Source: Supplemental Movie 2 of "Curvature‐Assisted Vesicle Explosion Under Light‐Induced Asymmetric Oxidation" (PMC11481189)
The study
The authors make giant unilamellar vesicles, cell-free spheres bounded by a DOPC lipid bilayer, with the water-soluble photosensitizer HPTS enclosed inside. Light makes HPTS oxidize the membrane lipids. They film how single vesicles respond and model the membrane mechanics.

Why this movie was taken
It is an example of one vesicle, loaded with 15 mM HPTS and 500 mM sucrose and kept in an isomolar glucose solution, filmed during illumination. Line-scanning confocal, single panel. Red is most likely the rhodamine lipid label (Rh-DPPE, excited at 561 nm); the paper notes for similar images that some HPTS signal may be mixed in. HPTS is excited with a 405 nm laser. Vesicles can contain lipid aggregates left from fabrication. Images were acquired at 50 frames per second and the movie is described as real time; the printed clock runs from 0.00 to 34.04 s. Whether 0 s is the exact start of illumination is not stated. Scale bar 10 µm.

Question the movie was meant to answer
What happens to the shape, membrane and contents of a vesicle with photosensitizer inside while it is illuminated, and when?

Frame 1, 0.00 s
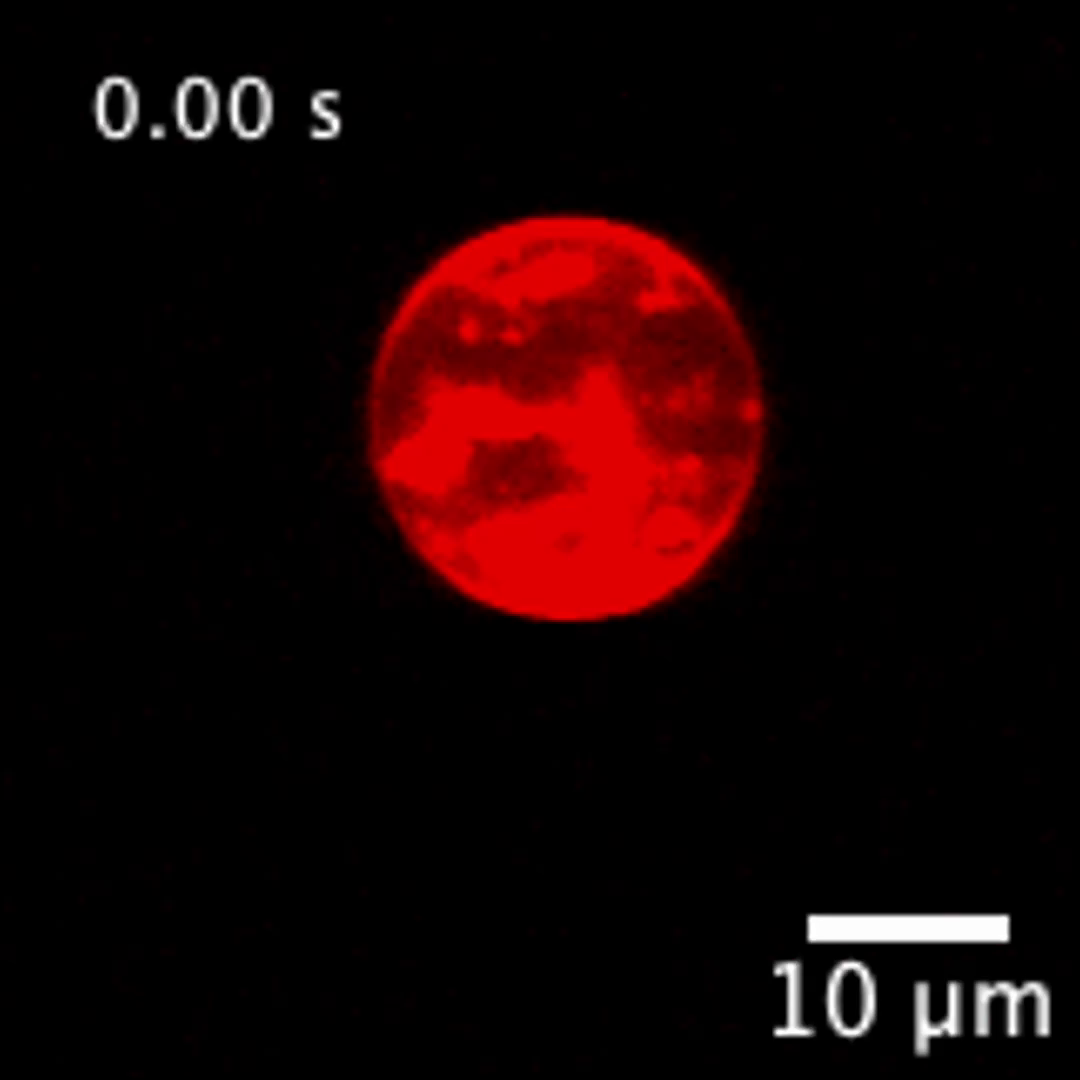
The system is a cell-free giant vesicle: a fluid DOPC bilayer only a few nanometres thick, enclosing sucrose and the photosensitizer HPTS. Water crosses this bilayer fairly readily, while sugars and the charged dye are largely held inside. The amount of lipid in the bilayer therefore sets the area, while the trapped solute sets the volume. Because a bilayer tolerates only about 2-4% of stretch before it ruptures (PMC8564416), any change in lipid area or in enclosed solute should appear as a change in shape, tension or leakage. Excited HPTS generates reactive oxygen species, which attack the double bond in each oleoyl chain. In other unsaturated bilayers, hydroperoxides enlarge the area per lipid, whereas chain-cleaved products thin the membrane and make it permeable. The movie tests which of these effects shape this vesicle, and when.

At the first time point the vesicle is intact and nearly spherical, about 20 µm across, with a smooth, closed rim, so it has little visible excess area. The lumen holds irregular, strongly labelled masses and small round bodies, probably lipid aggregates and internal membranes left from fabrication, which could act as a lipid reserve. The fainter signal between them exceeds that outside, consistent with retained HPTS bleeding into the channel or out-of-focus lipid. No oxidation response can be identified from this frame alone.

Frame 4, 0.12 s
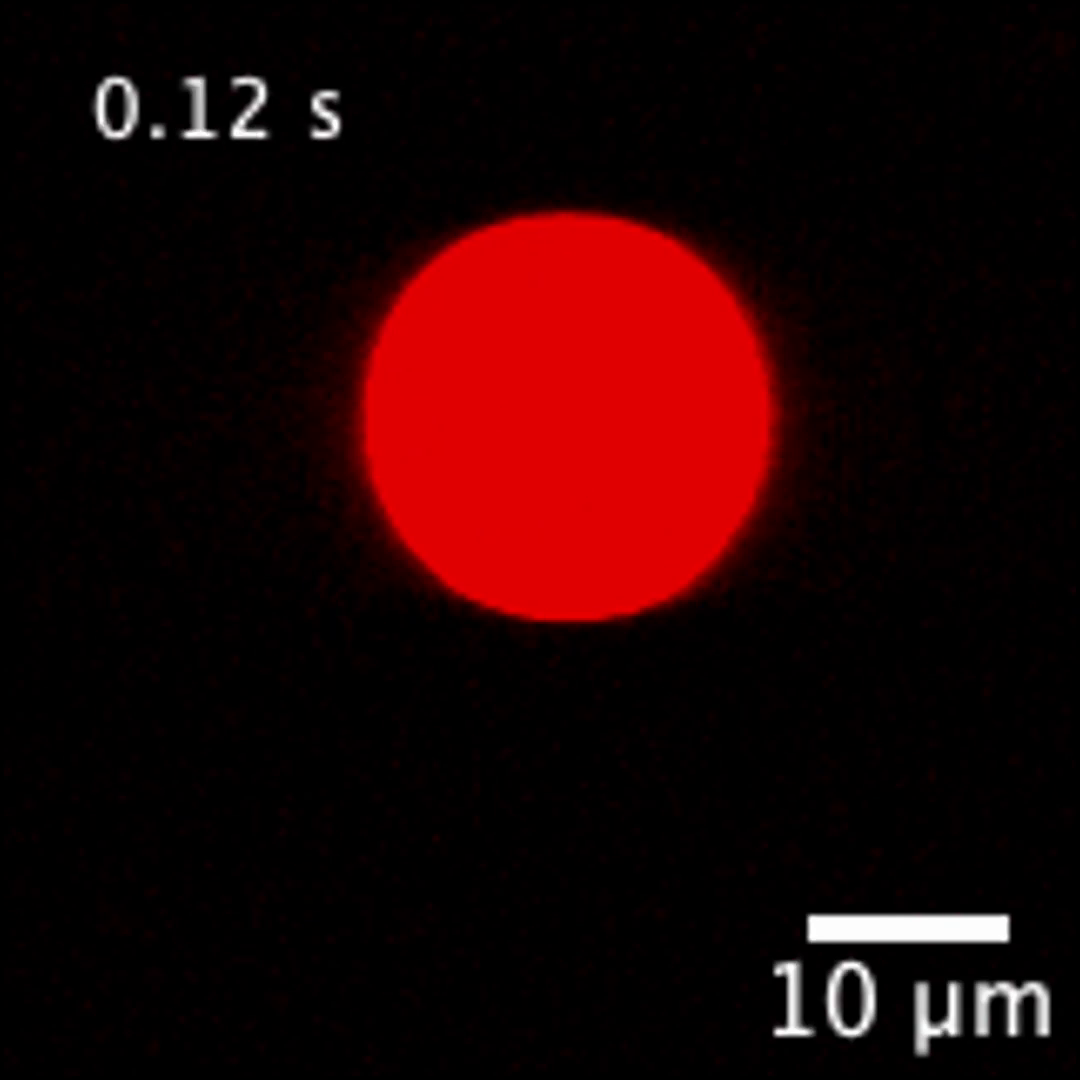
HPTS is probably being driven into its excited state throughout the lumen, which would start the photochemistry. By 0.06 s the whole interior is saturated with signal, and it remains so at 0.12 s. Lipid could not redistribute that fast, since bilayer lipids diffuse only a few µm² per second and large aggregates move more slowly still. Switching on the 405 nm laser, with HPTS emission spilling into the lipid channel, explains the jump better and would put illumination onset close to clock zero. The fainter luminal signal at 0 s may then be mostly out-of-focus lipid, though some HPTS emission is not excluded.

The sharp drop in signal at the boundary shows no gross leak. The vesicle looks about 5% wider on average, but real growth of that size would need about 10% more area within 60 ms, beyond what a bilayer can stretch. The widening also lies almost wholly along one axis, so it is glare from saturation. Oxidation products may already be forming, but no mechanical response is visible, and the aggregates are masked rather than demonstrably gone.

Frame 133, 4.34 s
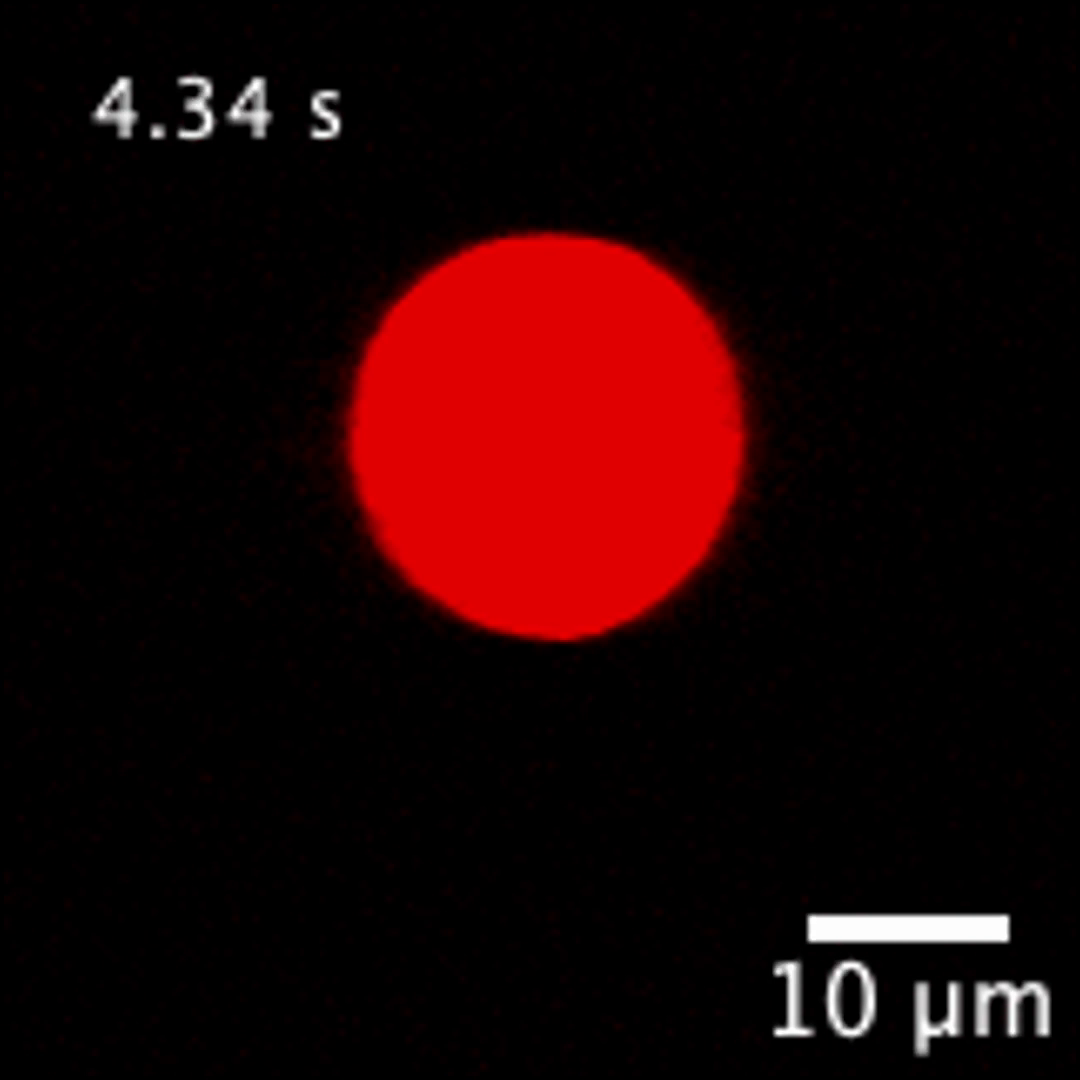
The membrane shows no measurable deformation in the first four seconds, although oxidation is probably under way. In other vesicles, photosensitized lipids acquire hydroperoxides and enlarge their leaflet within seconds (PMC8323123). Here the apparent mean diameter falls smoothly from about 21.4 to 20.4 µm, which only undoes the widening that came with saturation and returns the vesicle to its size at 0 s. The slight elongation left at 4.34 s is no greater than at the start. Irregularities along the contour stay below 0.1 µm, again no larger than at 0 s, so flattened or bulging stretches are not established.

A slack membrane would not have to look like this: another vesicle in the same study elongates by about 7% within 1.3 s and then rounds up again, even though its lumen saturates too. Any new area here is therefore small, taken up by tension release, or stored outside the visible contour. The lumen remains saturated against a dark exterior, so no gross leak or burst is visible, although saturation could hide modest dye loss and still masks the aggregates.

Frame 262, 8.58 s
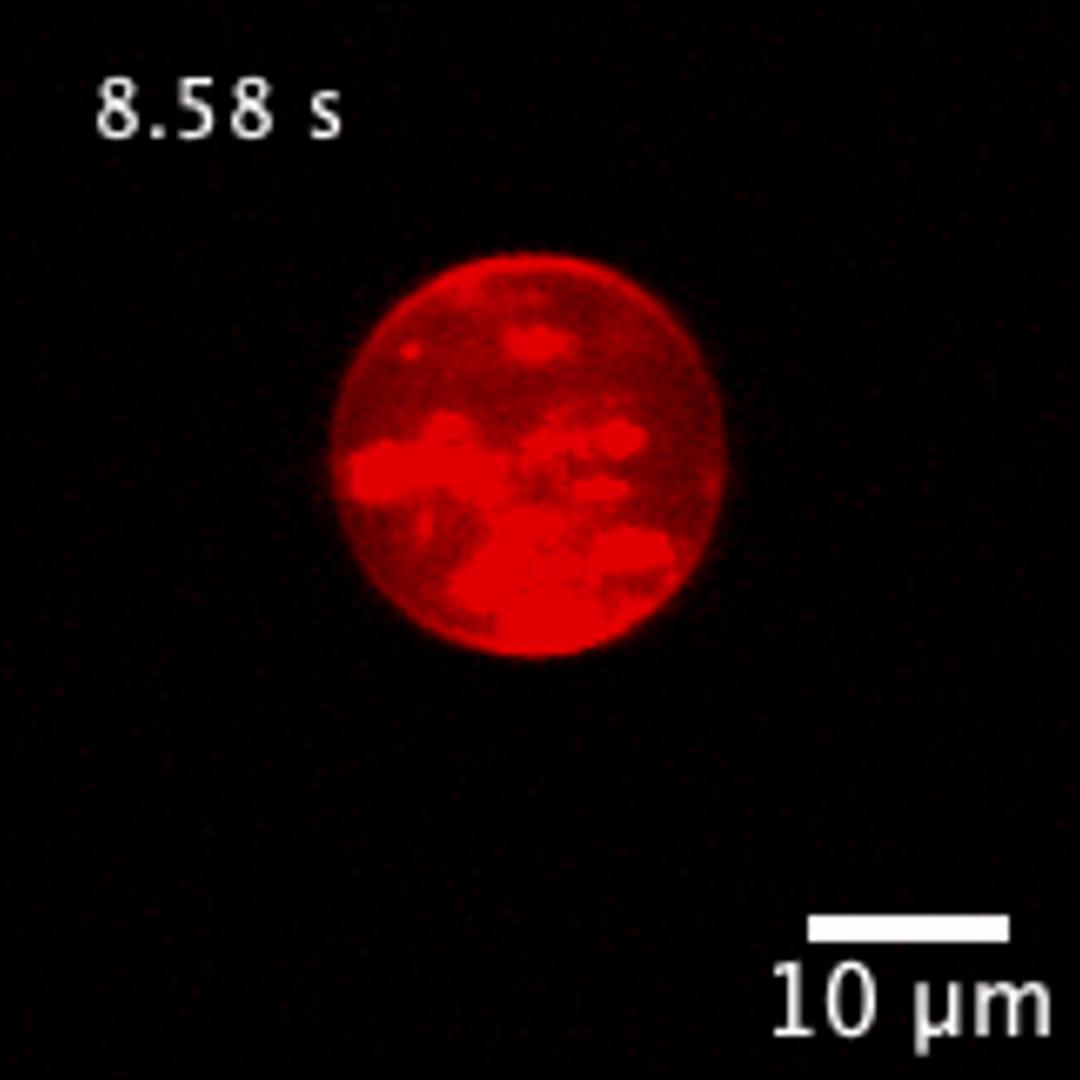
HPTS emission in the lumen is now dropping fast, while the bilayer stays closed and the vesicle keeps its volume. From about 5 s the signal falls below saturation near the rim first, and by 8.58 s a continuous membrane and the lipid aggregates are visible again. A small dye should mix across 20 µm well within a second, so the rim-first pattern probably reflects less dye depth and fewer aggregates there, not an inward-moving front of leakage. Photobleaching is the simplest cause, and would also slow oxidant production. Gradual escape through oxidized, more permeable bilayer remains possible, since leaked dye would dilute invisibly outside.

The aggregates persist, so this lipid reserve has not been wholly consumed; their apparent shrinkage largely tracks the fading dye. The outline is as round as before and the mean diameter stays at about 20.4 µm, so the membrane has neither stretched nor shed a measurable amount of area as the dye fades.

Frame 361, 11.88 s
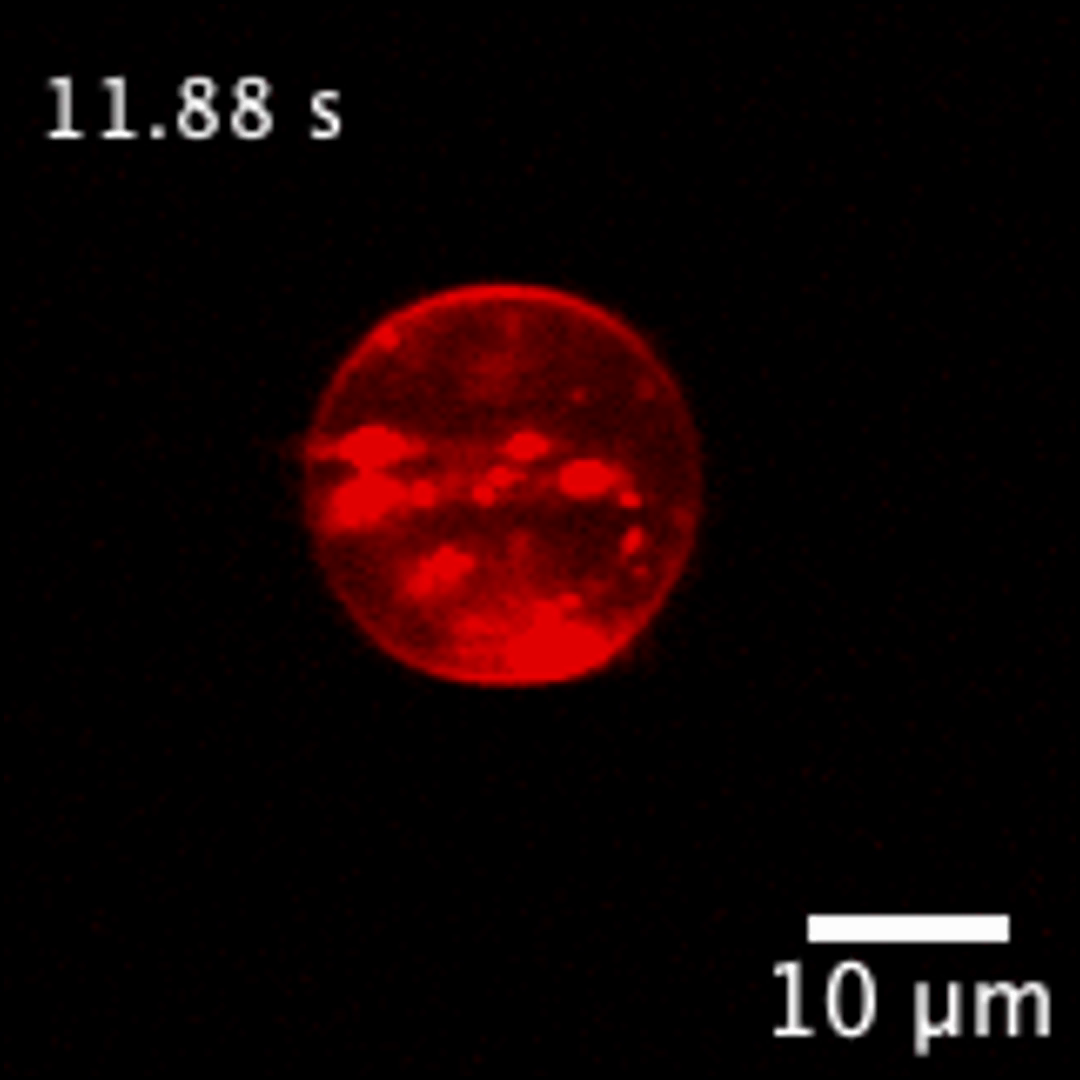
A small outward bud forms, slides along the membrane and disappears within a second, the first sign that material can leave the spherical contour. At 10.48 s a bright body about 1-1.5 µm across rises from the rim next to internal lipid. It travels roughly 5 µm along the membrane, then from about 11.2 s flattens into a bright stretch of rim that fades by 11.4 s. This looks like a bud being reabsorbed, with its labelled lipid spreading back into the bilayer; outward buds on other light-responsive vesicles can also be readsorbed (PMC6096984). A lipid droplet moving over the surface and then out of the optical section is possible too. A 1 µm bud would hold only about 0.25% of the vesicle's area. Its travel is fast for diffusion within a membrane, so surface flow probably carries it.

The vesicle body stays closed and near 20 µm within about 1%, so roughly 12 s of probable illumination has caused no visible rupture or large swelling. The steady luminal dimming fits continued photobleaching, though slow HPTS escape is still possible. As the dye fades, the lipid masses resolve into separate clumps that shift relative to one another, showing that many are mobile. The rim is brighter at two opposite poles, probably from polarized excitation of oriented lipid dye rather than membrane domains. The whole vesicle drifts about 2 µm, so it is not firmly anchored.

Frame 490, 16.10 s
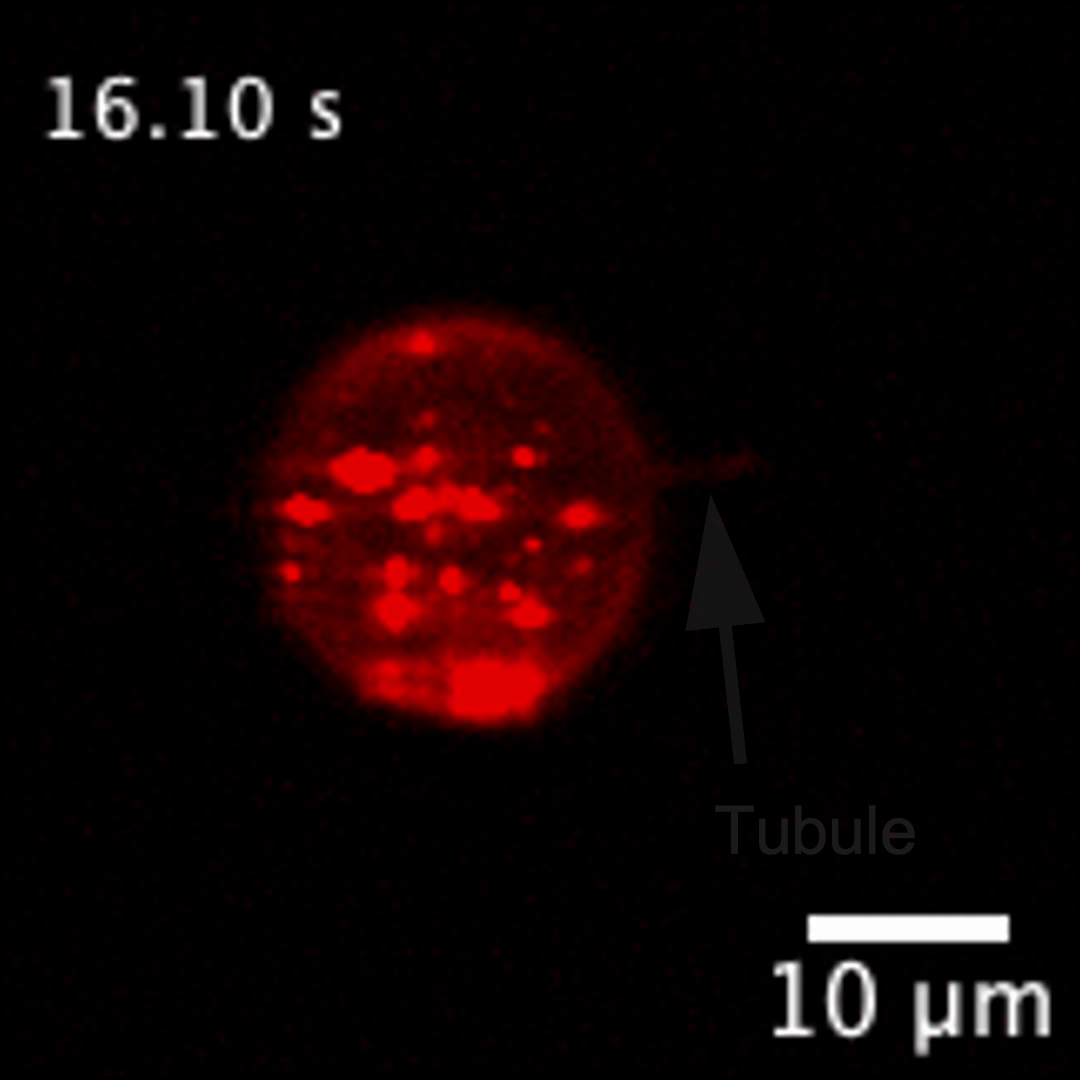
The membrane now carries part of its area in an outward tubule, so a nearly round body no longer means there is no excess membrane. A bead on a short neck appears beside the rim at 14.58 s, less than 0.1 s after the same stretch of sharply focused rim was bare, so it either springs out quickly or swings into the optical section. It stays about 1 µm from the rim until the view blurs, and by 16.10 s a thin tubule extends about 5 µm into the glucose. It lies on the same side of the vesicle as the earlier bud. If its radius is around 100 nm, it holds only about 0.3% of the vesicle's area and almost no volume.

Hydroperoxide-driven expansion probably lowered tension enough to permit this. Outward bending also favours a relatively larger outer leaflet or a sugar-induced curvature, since expansion of the inner leaflet alone should favour inward bending. In other vesicles, sucrose inside and glucose outside can generate outward curvature (PMC6096984).

The membrane blurs at 13.98 and 15.44 s but returns sharply at nearly the same diameter between them, indicating focal movement rather than rupture. Lipid aggregates remain, so the reserve is not exhausted.

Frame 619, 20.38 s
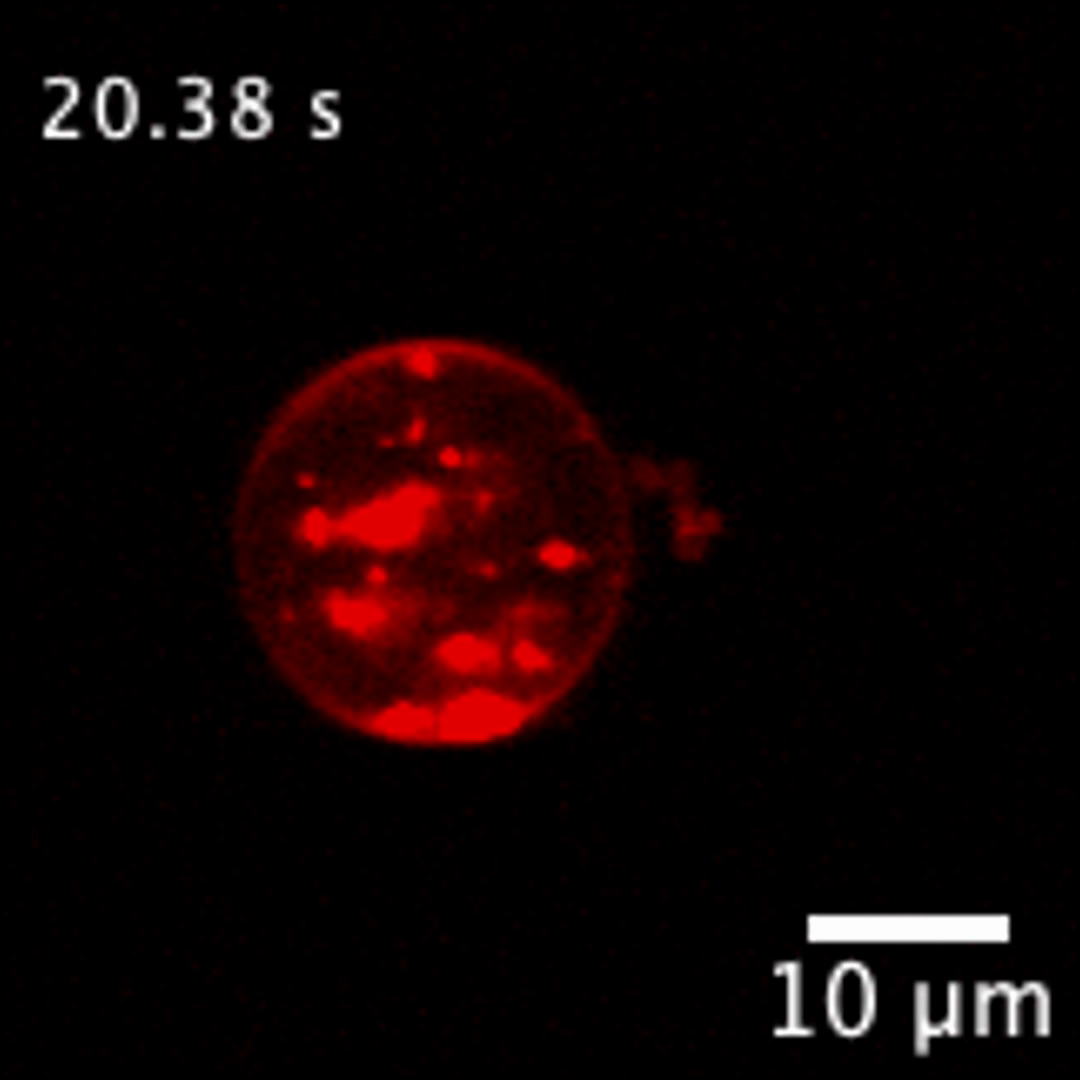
The tubule behaves as a soft, free-ended extension of the bilayer, probably stabilized by curvature rather than pulled taut. It lengthens from about 5 to 7 µm by 18.28 s, though part of this gain may be membrane moving into the optical section. It then undulates, kinks and folds on a micrometre scale. At 20.38 s it reaches only about 4-5 µm from the rim, but the visible path along its bends is still near 7 µm, so most of the shortening looks like crumpling rather than reabsorption. The brighter tip fits overlapping membrane.

Thermal bending or local flow could crumple it, while early retraction under rising tension cannot be excluded. Such tight bends suggest a tube narrower than the 100 nm radius assumed earlier, or a softened bilayer; either would need little stored area.

The vesicle body remains round at about 20 µm, with no visible rupture. Lipid aggregates persist, some staying beside the membrane while others rearrange in the lumen, so they give no clear evidence of consumption.

